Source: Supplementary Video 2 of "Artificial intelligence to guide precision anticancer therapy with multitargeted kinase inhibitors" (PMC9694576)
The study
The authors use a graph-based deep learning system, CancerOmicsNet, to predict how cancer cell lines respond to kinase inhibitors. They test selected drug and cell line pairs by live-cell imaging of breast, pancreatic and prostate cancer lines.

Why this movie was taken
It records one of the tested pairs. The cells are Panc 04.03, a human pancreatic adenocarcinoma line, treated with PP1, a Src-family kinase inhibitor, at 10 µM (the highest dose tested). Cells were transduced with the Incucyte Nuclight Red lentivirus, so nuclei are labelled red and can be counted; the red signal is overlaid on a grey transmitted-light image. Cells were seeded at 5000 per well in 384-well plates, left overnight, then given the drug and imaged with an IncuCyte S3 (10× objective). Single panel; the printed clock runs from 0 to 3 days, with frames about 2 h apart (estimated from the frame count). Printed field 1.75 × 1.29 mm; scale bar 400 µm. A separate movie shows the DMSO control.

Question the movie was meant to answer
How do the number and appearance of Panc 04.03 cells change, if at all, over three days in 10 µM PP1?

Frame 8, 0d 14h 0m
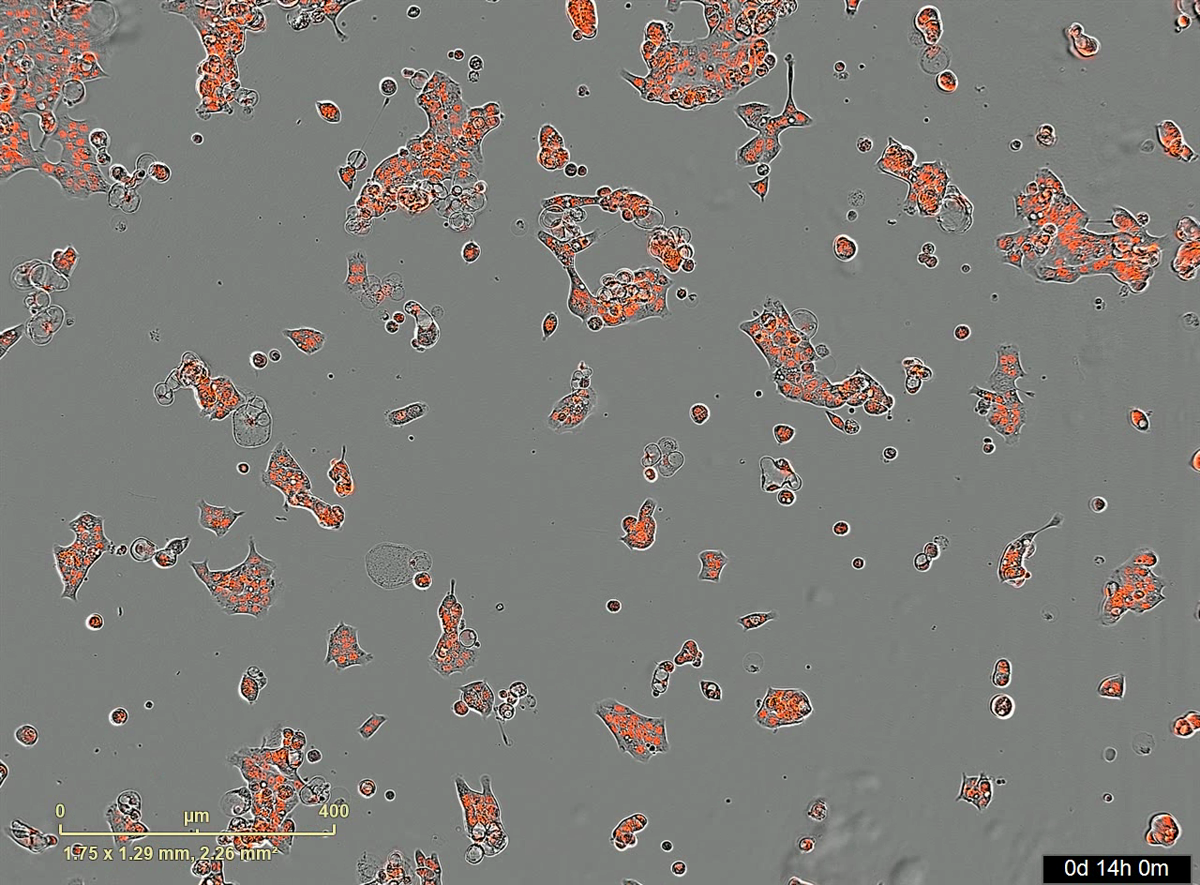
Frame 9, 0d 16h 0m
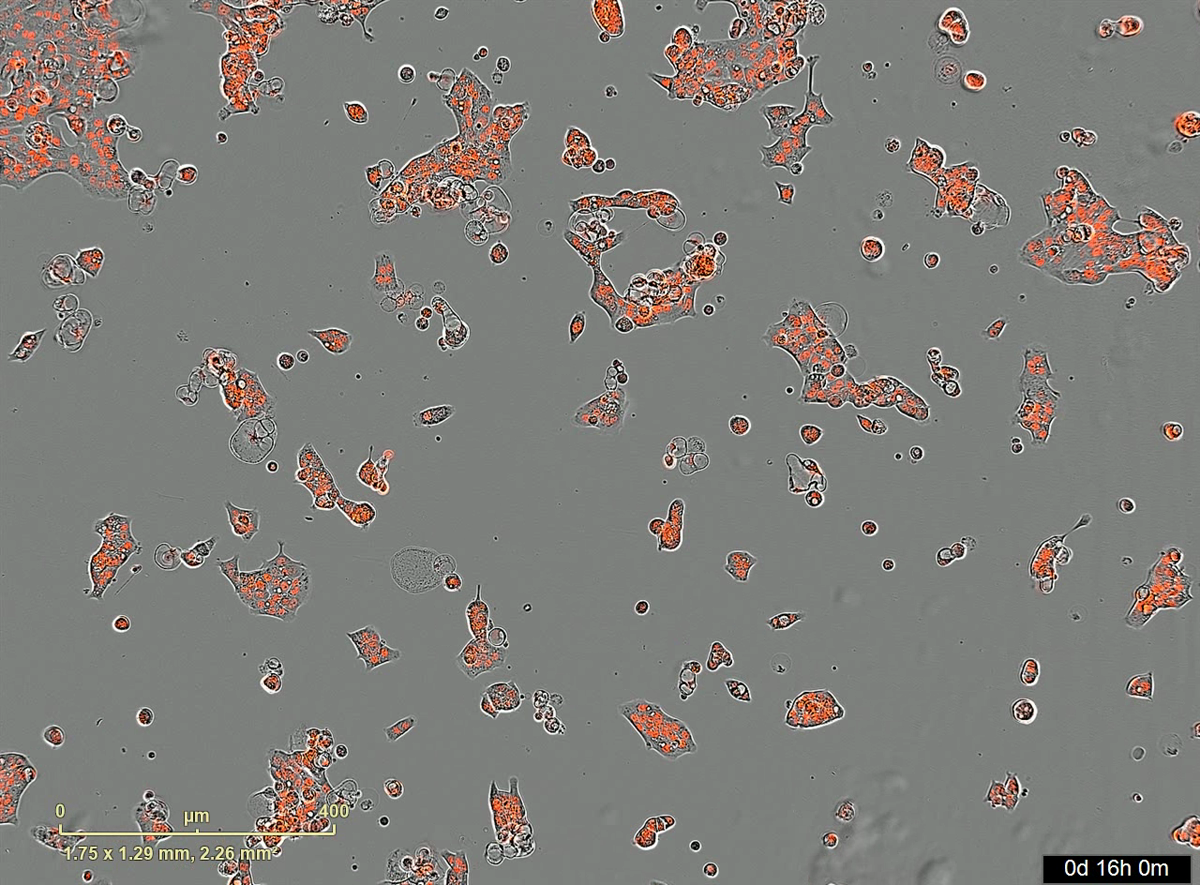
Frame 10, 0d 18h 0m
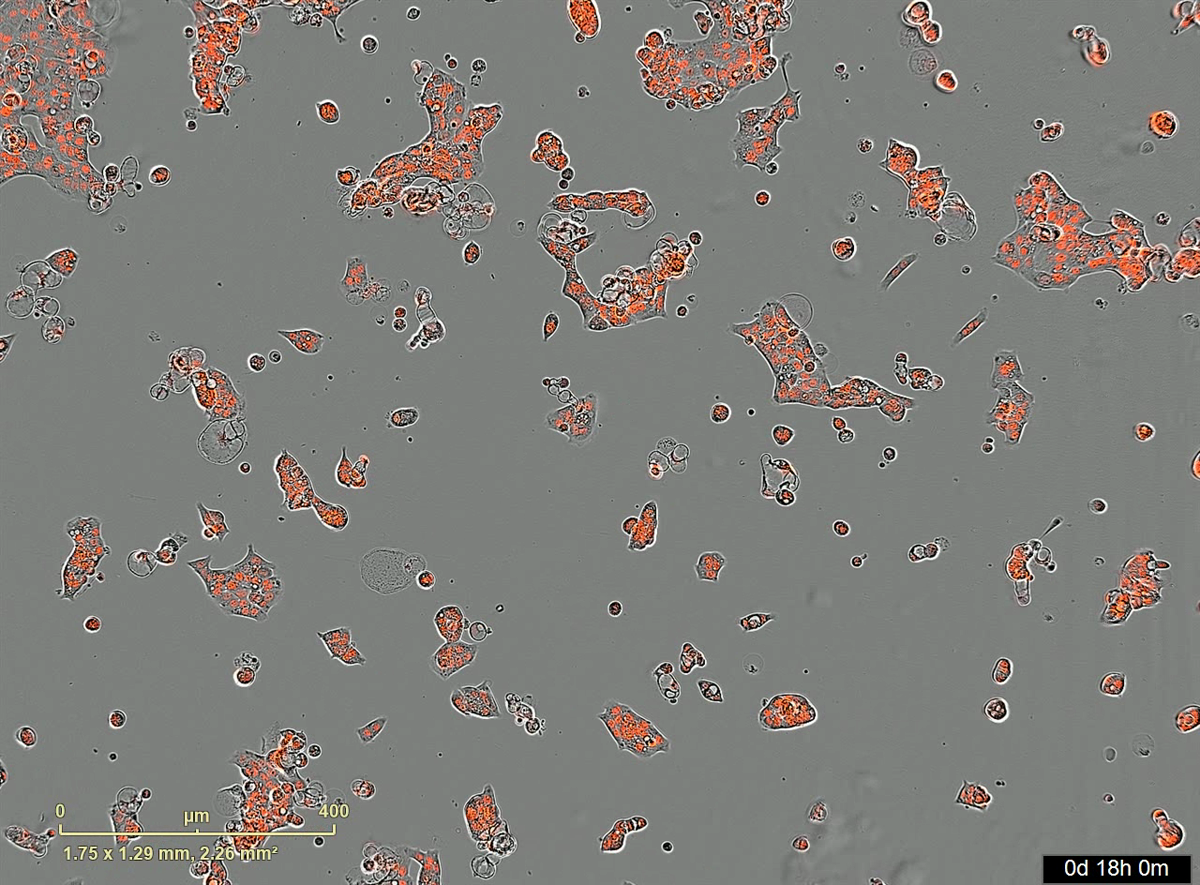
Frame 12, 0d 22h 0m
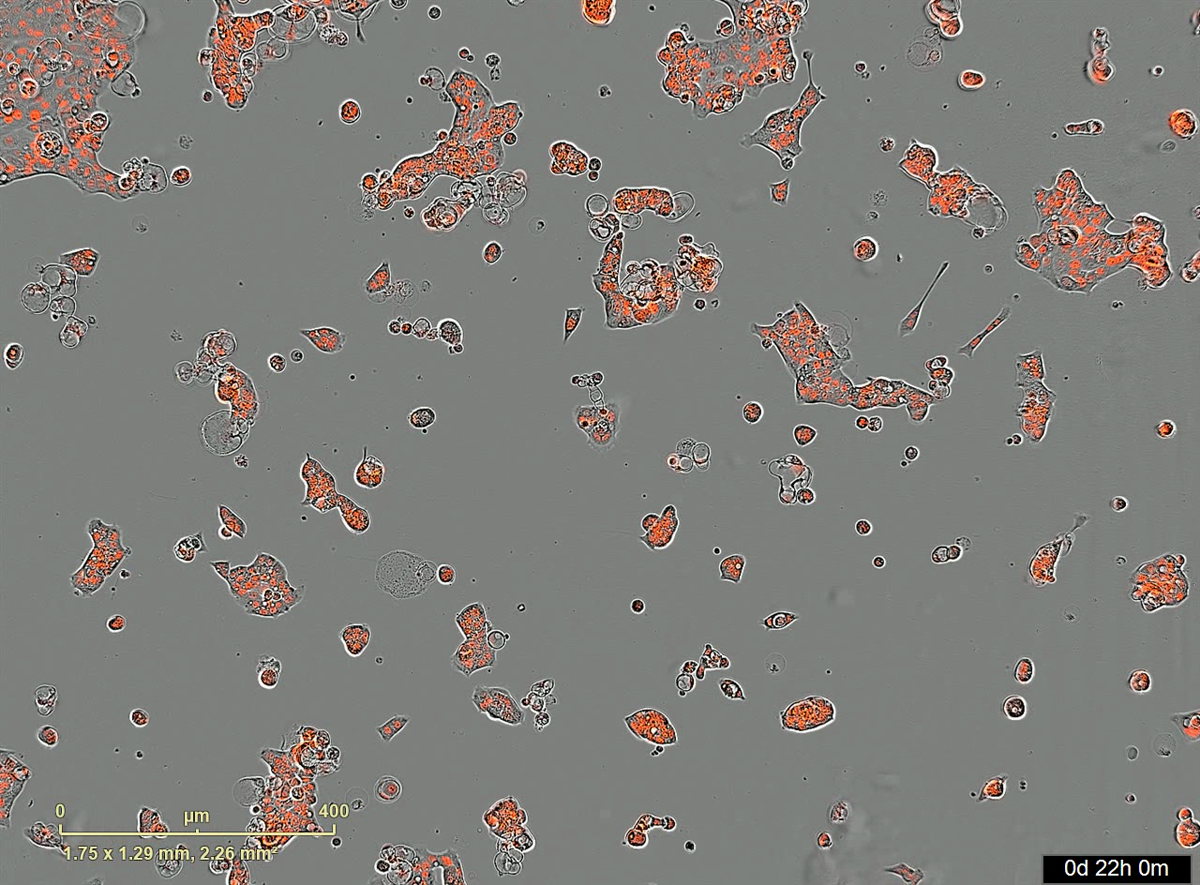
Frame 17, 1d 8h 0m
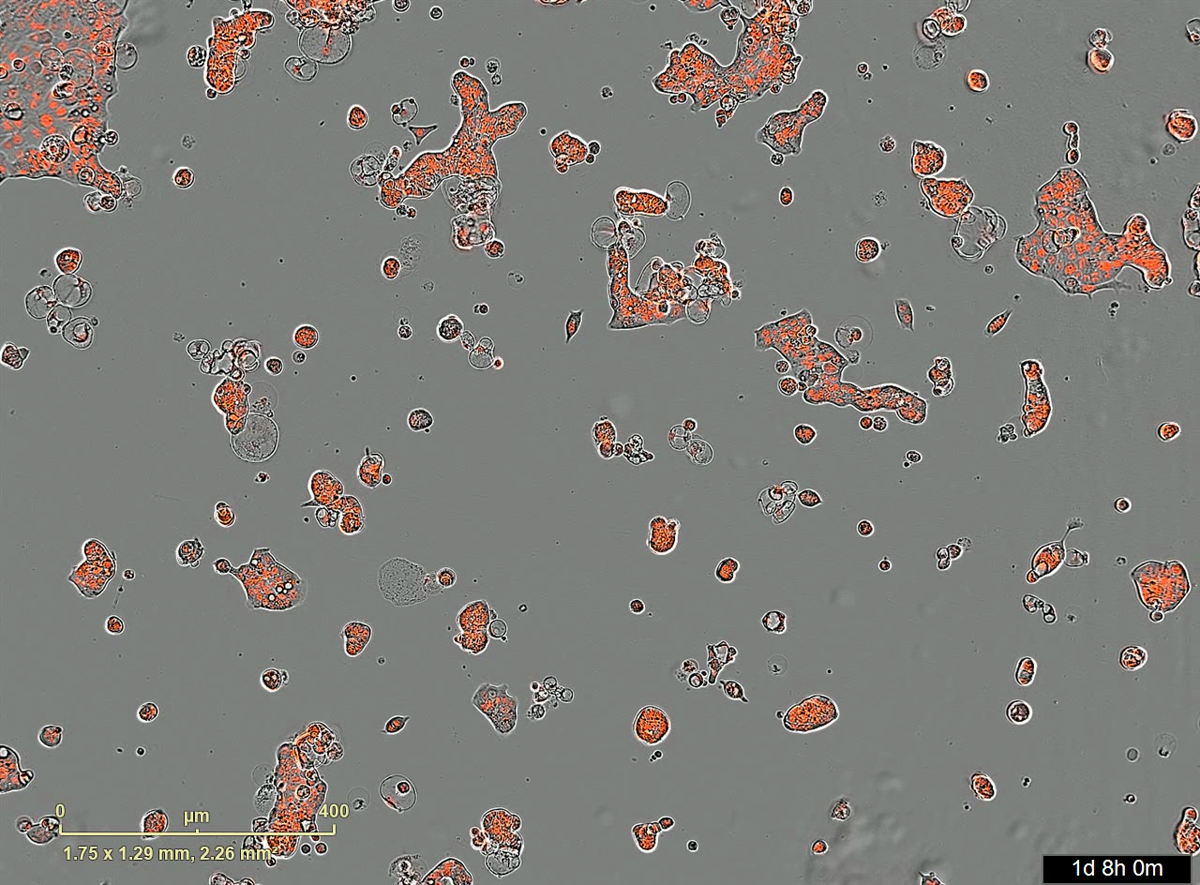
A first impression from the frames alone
Division reversal makes a binucleate cell that stays alive and can still polarise about two days later. Frames: a spindle with one labelled nucleus at 12 h becomes two touching labelled halves at 14 h, is one round cell at 16 h, and is a spindle with two nuclei at 18 h. It later shortens and rounds at 1d 12h, looks two-lobed at 2d 4h, then spreads again as a spindle by 2d 14h with label in two masses. A second cell cleaves at 8 h and re-joins by 10 h. Known: FAK-Src signalling helps time abscission in fibroblasts (PMC5058720). Inference: PP1 may hold down cell number partly by turning divisions into binucleation without killing the cell. Poor spreading during division, off-target kinases or a normal rate of failure in this line could also explain it; DMSO cells include multinucleate ones too.

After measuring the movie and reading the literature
Daughter cells rejoin, with or without the drug
Lone pancreatic cancer cells in the drug PP1 divide and the two halves go back into one outline (4 of 4 divisions followed), but the same happened in 4 of 4 divisions followed in untreated control cells, and the movie cannot tell one cell with two nuclei from two daughters pressed together.

First, what could not be shown. Telling one binucleate cell from two sisters pressed together needs a membrane marker, which this movie lacks; my one image test for a boundary failed on its controls. A drug effect needs a failure rate per mitosis in both conditions, which 2 h frames and hand-picked cells cannot give.

What is seen is real. After the frames are aligned, the reader's cell has one nucleus at 12 h, two small labelled bodies at 14 h, one round body at 16 h and a two-nucleus spindle at 18 h. The label supports a division: the total is about the same before and after, and one mass gives way to two near-equal ones that then grow. A dark ball touches this cell, but it carries little label. A neighbour without a ball rounds at 14 h and emerges with two and then three label masses. A third cell goes from one nucleus to two between 8 and 12 h. A fourth splits and rejoins but stays round through frame 20, the last viewed. Thus 4 of 4 divisions followed in PP1 end in one outline. The pair stage was caught in two of them, and spreading again after about a day as a ball was seen in one.

The proposed meaning fails the control. In DMSO, 4 of 4 isolated divisions followed do the same: a cleaved pair, then one outline, with two nuclei on spreading in three and a persistent small ball in the fourth. No separating sisters were noticed in the extra regions viewed. Nothing here links the event to PP1, and no wider rate can be stated.

Whether these are binucleate cells is open. By eye, a straight line crosses the first cell between its label masses when it is compact, with a deep notch at 2d 4h, and similar lines appear in the third cell and in one DMSO pair. Against that, several spread cells show no line, and the contrast test did not help. I lean to adherent sisters at about 60%, as inference.

The source paper counts nuclei; its figures of this experiment (5, 6, 7) and the passages read do not address division outcome. FAK-Src control of abscission in fibroblasts makes a drug effect conceivable, but in hepatocytes Src inhibition lowers binucleation. Restored E-cadherin under Src inhibition in pancreatic cancer cells would not explain the DMSO cases. This is best taken as an ordinary event seen with and without the drug.

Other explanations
1. True furrow regression giving one binucleate cell, in both PP1 and DMSO: about 35% as the main account. For: smooth single outlines in A and B, one apparently continuous lamella in D1, and the failed line test. Against: the lines seen by eye in A, C and D2. Needs a membrane marker; cannot be run here.
2. PP1 raises the rate of cytokinesis failure: about 5%. Against: 4 of 4 in PP1 and 4 of 4 in DMSO. The sample is hand-picked and small, so a difference in rate over all mitoses is not excluded.
3. Cell A took up or fused with the adjoining ball: about 5%, for that cell only. For: the ball is gone at f9. Against: it is nearly unlabelled, the two nuclei are near equal with total red conserved, and B did the same with no ball.
4. Tracking or alignment error: under 5%; the cells are isolated and followed frame by frame.

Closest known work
Nearest opened: PMC5058720: adhesion, through FAK-Src, controls abscission in non-transformed fibroblasts; about 90% of adherent cells finish in 2-3 h, none in suspension. Same: adhesion and Src linked to late cytokinesis. Differs: fibroblasts; no PP1, PP2 or binucleate hits in its searched text.
PMC5125678 (opened): TGFbeta causes hepatocyte binucleation by cytokinesis failure, and Src inhibitors reduce it, the opposite direction to the reader's idea.
PMC6383685 (opened): Src inhibition by dasatinib restores E-cadherin in sensitive pancreatic cancer cells; divisions are not followed.
PMC5412395 (abstract only): v-Src raises binucleation. PMC4654868 (abstract only): PP1 and PP2 block ALK5 in pancreatic cancer cells.
What is left as new: only a description in this line, seen equally in the control. No paper was found that describes it in Panc 04.03 (5 searches).

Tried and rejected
Alignment worked for PP1 and failed for DMSO as cells filled the field, so DMSO cells were read from fixed crops over early frames. A line-contrast score failed on its own controls and gave no support for a boundary. Extra regions were viewed for divisions whose sisters separate: none was seen in one more PP1 region or two more DMSO regions, which gave two more DMSO rejoining cells; this was by eye at 2 h spacing, so separations could be missed. Not counted: PP1 cell F, already round at frame 1; PP1 cell G, already several nuclei; another DMSO cell that began as a pair (the third sheet of a check, not D3). Not possible here: rate per mitosis, membrane continuity, DNA content, other Src inhibitors.

